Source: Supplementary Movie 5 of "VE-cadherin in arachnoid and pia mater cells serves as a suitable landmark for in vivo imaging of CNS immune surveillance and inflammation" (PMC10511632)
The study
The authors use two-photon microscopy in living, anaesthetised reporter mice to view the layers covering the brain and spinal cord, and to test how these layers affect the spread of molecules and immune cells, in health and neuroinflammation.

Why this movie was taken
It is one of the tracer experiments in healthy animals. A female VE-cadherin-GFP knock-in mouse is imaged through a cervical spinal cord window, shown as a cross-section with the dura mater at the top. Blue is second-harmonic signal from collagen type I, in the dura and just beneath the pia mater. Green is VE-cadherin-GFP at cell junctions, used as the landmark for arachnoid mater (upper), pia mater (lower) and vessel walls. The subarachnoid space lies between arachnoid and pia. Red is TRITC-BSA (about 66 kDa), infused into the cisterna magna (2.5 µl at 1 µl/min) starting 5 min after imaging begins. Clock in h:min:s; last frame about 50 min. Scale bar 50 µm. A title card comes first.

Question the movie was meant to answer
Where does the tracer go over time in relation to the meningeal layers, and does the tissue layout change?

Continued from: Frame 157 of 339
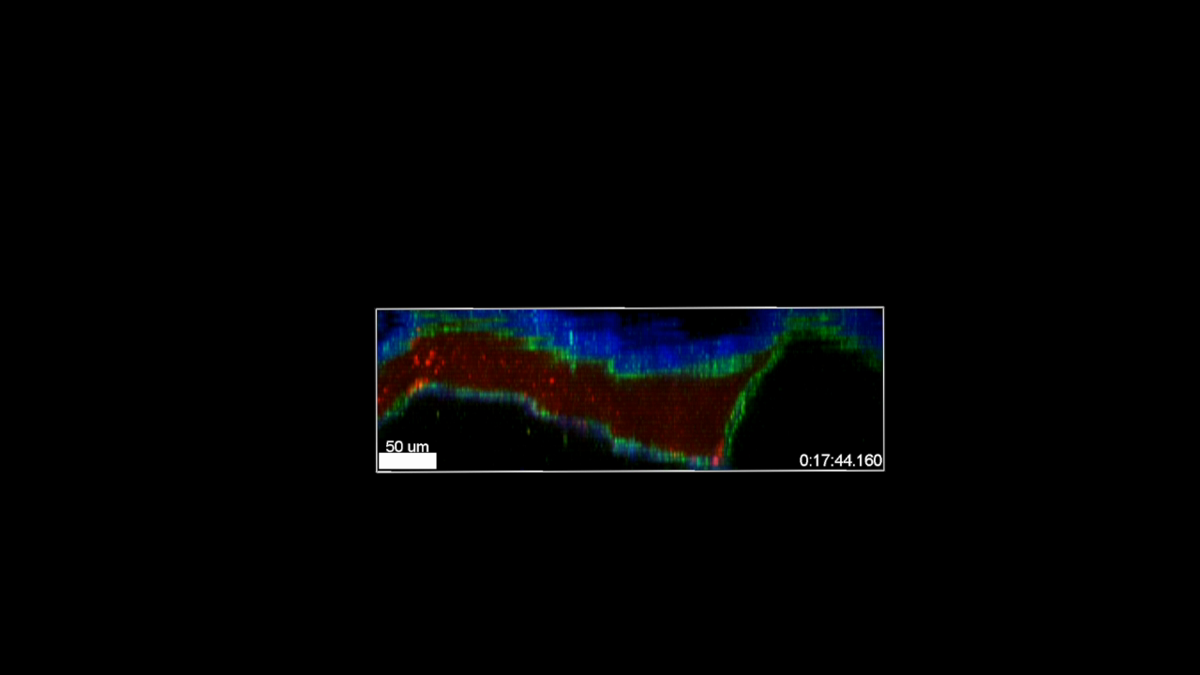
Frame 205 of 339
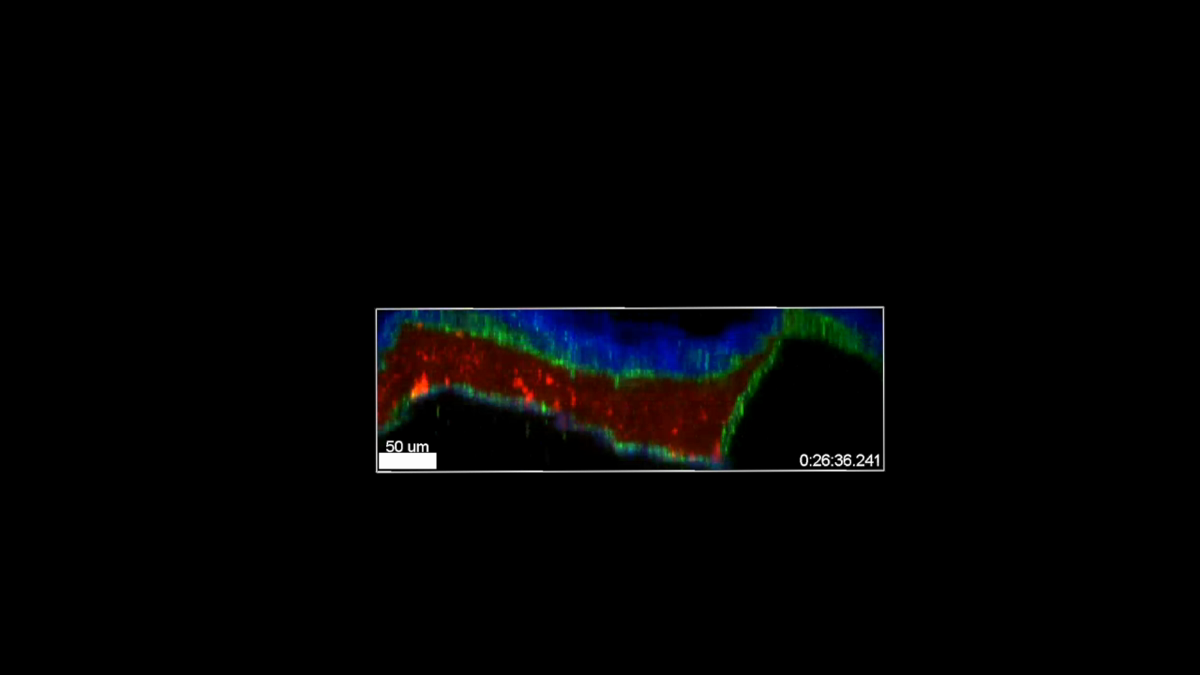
The subarachnoid space goes on filling and then holds its tracer. From 17:44 the fluid's TRITC-BSA signal climbs by roughly a third until about 22 min, then levels off to 26:36, so delivery continued well after the pump should have stopped before coming close to balance with clearance. Arachnoid and pia stay about 50 to 55 µm apart over the cord's shoulder. The dura remains free of haze about 15 min after tracer first appeared, strengthening the case for an arachnoid barrier. No tracer band or new perivascular streak appears below the pia; faint specks there, present before infusion, stay visible but do not grow.

Tracer also collects in places. The pial spot seen before infusion becomes clearly larger from about 20:41 and stays in place, which fits uptake by resident macrophages, whose lysosomes are often autofluorescent; aggregates caught on trabeculae would look similar. From about 22:10 a looser group of bodies gathers above the pia nearer the vein, shifting between samples. Two small spots lie within the arachnoid's GFP line from about 20:41. A bright body in mid-fluid at 19:12 shrinks within minutes, so it more likely drifted through than settled.

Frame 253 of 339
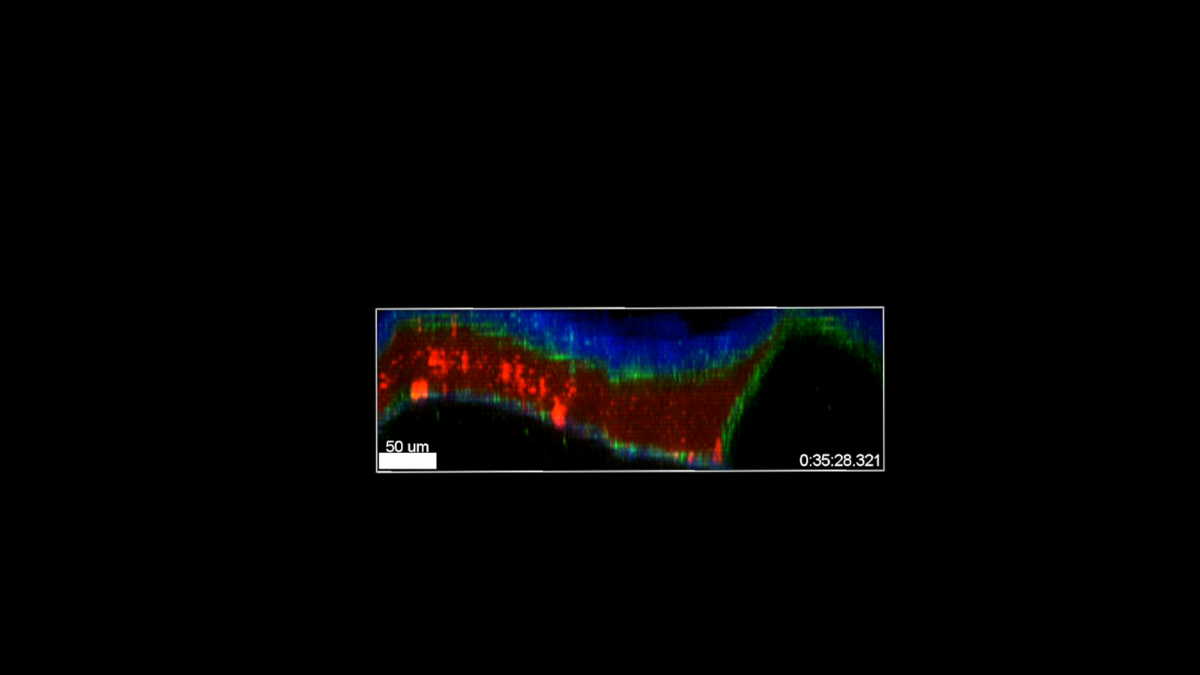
The subarachnoid compartment still holds its tracer, but more TRITC-BSA is gathering into particles and probably cells. Over the shoulder, roughly cell-sized bright bodies appear in mid-fluid around 29:33. They change position and grouping between 90 s samples, and by 35:28 many smaller ones surround them. The group above the pia becomes a large deposit by 32:31 and then looks more compact, while the older pial deposit stays put and a third grows at the foot of the dorsal vein from about 28 min. The older deposit emitted in both channels before infusion, as an autofluorescent macrophage might, and has since gained mainly TRITC signal.

Two populations seem likely: anchored cells taking up protein, and mobile cells or aggregates caught on trabeculae. Leptomeningeal lymphatic endothelial cells, which also internalise macromolecules from cerebrospinal fluid (PMC6989586), are an alternative to macrophages. A single section cannot distinguish movement from bodies entering the plane.

A spot at the arachnoid, present since about 20:41, becomes a short streak reaching toward the dura. With depth blur and no surrounding haze, it suggests a tracer-laden cell more than a leak. The dura and cord otherwise stay dark, and the space remains widened.

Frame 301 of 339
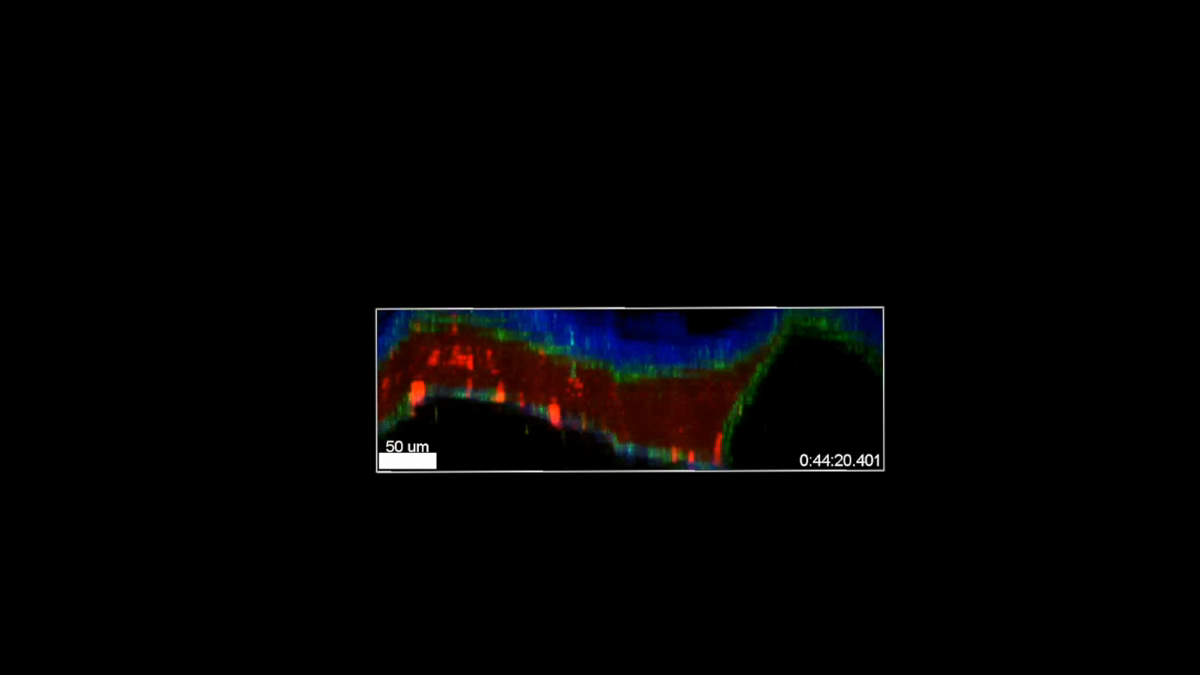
The subarachnoid space is losing suspended material from this section while more tracer is held at the pia. Between 35:28 and 44:20 the mid-fluid bodies over the shoulder shrink to less than a third of their earlier area; by 42:51 most are gone except the shoulder cluster and a small group below the GFP-positive strand. From 41:23 new deposits line the pia there and remain at 44:20. Bodies may have settled or attached, or pial macrophages may be taking up protein, but one section cannot show that the lost bodies became the deposits. The fluid itself dims by about a tenth, but the dura's collagen signal falls almost as much, so reduced light collection explains most of it and clearance cannot be inferred. No drainage shows: arachnoid and pia remain about 55 µm apart.

Some pial deposits also show signal in the GFP channel, more than equally bright bodies in mid-fluid do, so overlap with pial GFP or autofluorescence probably adds to any bleed-through.

The arachnoid streaks have not spread into a dural haze more than 30 min after tracer arrived, which favours local retention over leak. The cord remains dark, and the older pial deposit's brief elongation coincides with tissue shifts, so it need not mean entry.

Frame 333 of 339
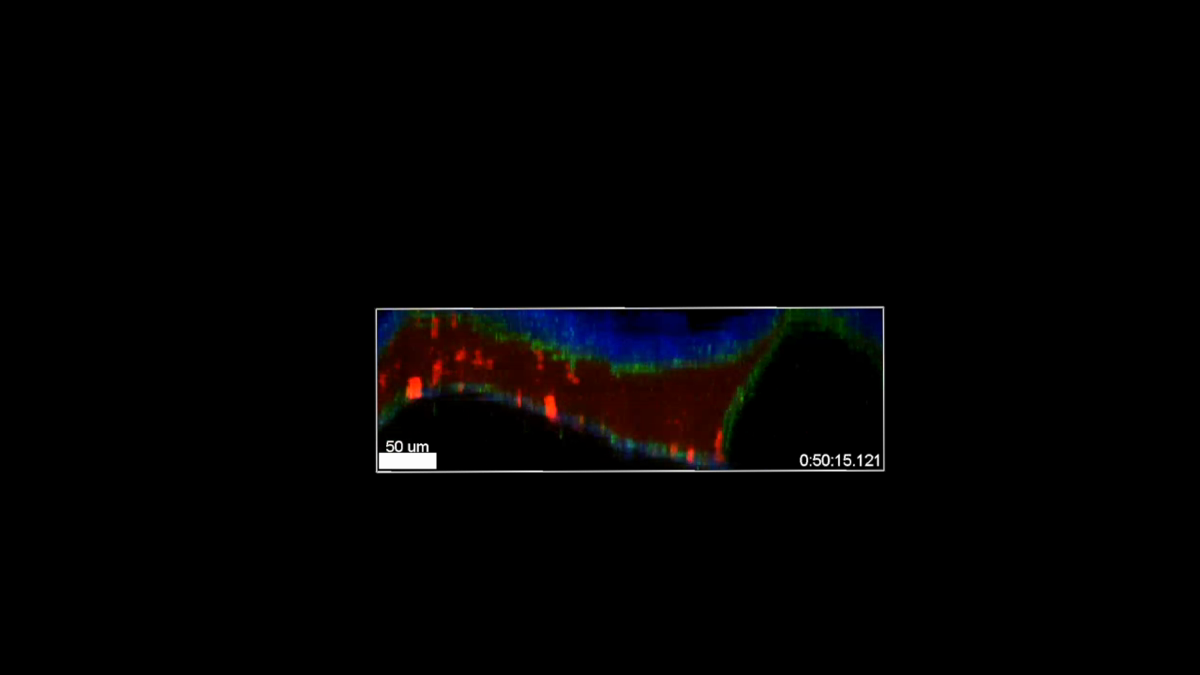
The subarachnoid space ends the recording still widened and filled with TRITC-BSA, more than 40 min after infusion should have stopped. Arachnoid and pia remain about 54 to 58 µm apart over the shoulder, so the layout change has not reversed. The fluid signal falls by about a fifth in this interval. Collagen signal falls only about 5%, but GFP in the dorsal vein wall falls by a similar amount, so bleaching could account for the dimming, although slow clearance is possible.

The bodies in mid-fluid are less settled. Their cluster holds together until 47:17, then opens into separate bodies by 48:46 and is more scattered at 50:15, when a new streak also appears at the arachnoid. Loosely held cells or aggregates carried by fluid would fit, as would movement through the plane. The two large pial deposits and the one at the foot of the vein stay anchored, whereas a smaller one between the large pair is gone at 50:15.

About 38 min after tracer arrived, no haze has spread into the dura, strong evidence for an arachnoid barrier here. The cord also shows no spreading tracer, while fluid equally deep beside the vein remains clearly labelled, so the pial surface also appears to hold back albumin; only weak entry could be hidden by scattering in the cord.

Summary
The dura, arachnoid and pia divide the tissue around the cord into fluid compartments. At rest (0:00), VE-cadherin-GFP showed arachnoid and pia closely apposed over the cord's shoulder, with open subarachnoid space only in a pocket beside the large dorsal vein. They parted slightly at 5:54, just after infusion was due to start, and stood about 45 µm apart at 7:23 and nearly 60 µm at 8:52. Added fluid pressure probably separated them before any tracer was visible. TRITC-BSA appeared faintly at about 11:49 and brightened until about 22 min, probably carried by cerebrospinal fluid flow and mixing rather than diffusion. To 50:15 it stayed between arachnoid and pia, with no spreading signal in dura or cord. The fluid dimmed by about a third after 34 min, but collagen and GFP signals also fell, so little of this can be assigned to clearance. After settling slightly, the space remained widened. From about 20:41, bright deposits grew along the pia and later at the vein's foot, while bodies in mid-fluid gathered, thinned out and regrouped, suggesting uptake by cells or aggregation.

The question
The tracer fills the subarachnoid space and stays there for about 38 min after arrival. The layout does change: arachnoid and pia separate over the shoulder before tracer appears, and remain apart. Frame 61 gives the baseline, 109 the widening without tracer, and 157, 205 and 333 the filled space between a tracer-free dura and a tracer-free cord. The movie strongly supports an arachnoid barrier to albumin-sized protein. It also supports a barrier at the pial surface: the cord stays dark although fluid at the same depth beside the vein is clearly labelled, and faint specks beneath the pia remain visible without growing. It cannot separate the pia from the basement membrane and glia limitans beneath it, or exclude weak entry hidden by scattering. The cause of widening is answered only partly, because no infusion-free control is shown.

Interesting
First, the widened space does not relax over 40 min. In the study's inflamed, dextran-infused animal, the membranes part in the same way early on but draw together again over the following 10 to 30 min. Disease, tracer size and animal all differ there. Another movie from the study shows open space over a healthy cord with no tracer infusion described, so cannulation or surgery may have drained fluid here and infusion restored a collapsed space. I am confident of the widening, unsure of its cause. Imaging before cannulation, and measuring pressure during slower or smaller infusions, would help.

Second, tracer gathers at the pia, including where a spot glowed in both channels before infusion. Resident macrophages may be taking up albumin; border macrophages engulf ovalbumin within 30 min in other work (PMC12713129). Leptomeningeal lymphatic endothelial cells (PMC6989586) or aggregates on trabeculae are alternatives. I am moderately confident of accumulation, less so of uptake. Macrophage and Prox1 reporters, ultracentrifuged tracer and macrophage depletion would test this.

Third, the dorsal vein's lumen stays dark throughout, although in the inflamed animal given 3 kDa dextran the matching lumen lights up within minutes. Slower drainage of the larger protein, an intact barrier or simple dilution in blood could explain this. I am fairly confident of the vein's identity from its shape, lack of subpial collagen and the dextran-filled match, but not of the reason for the difference. Both tracer sizes infused in healthy and inflamed animals, with blood sampling, would separate them.

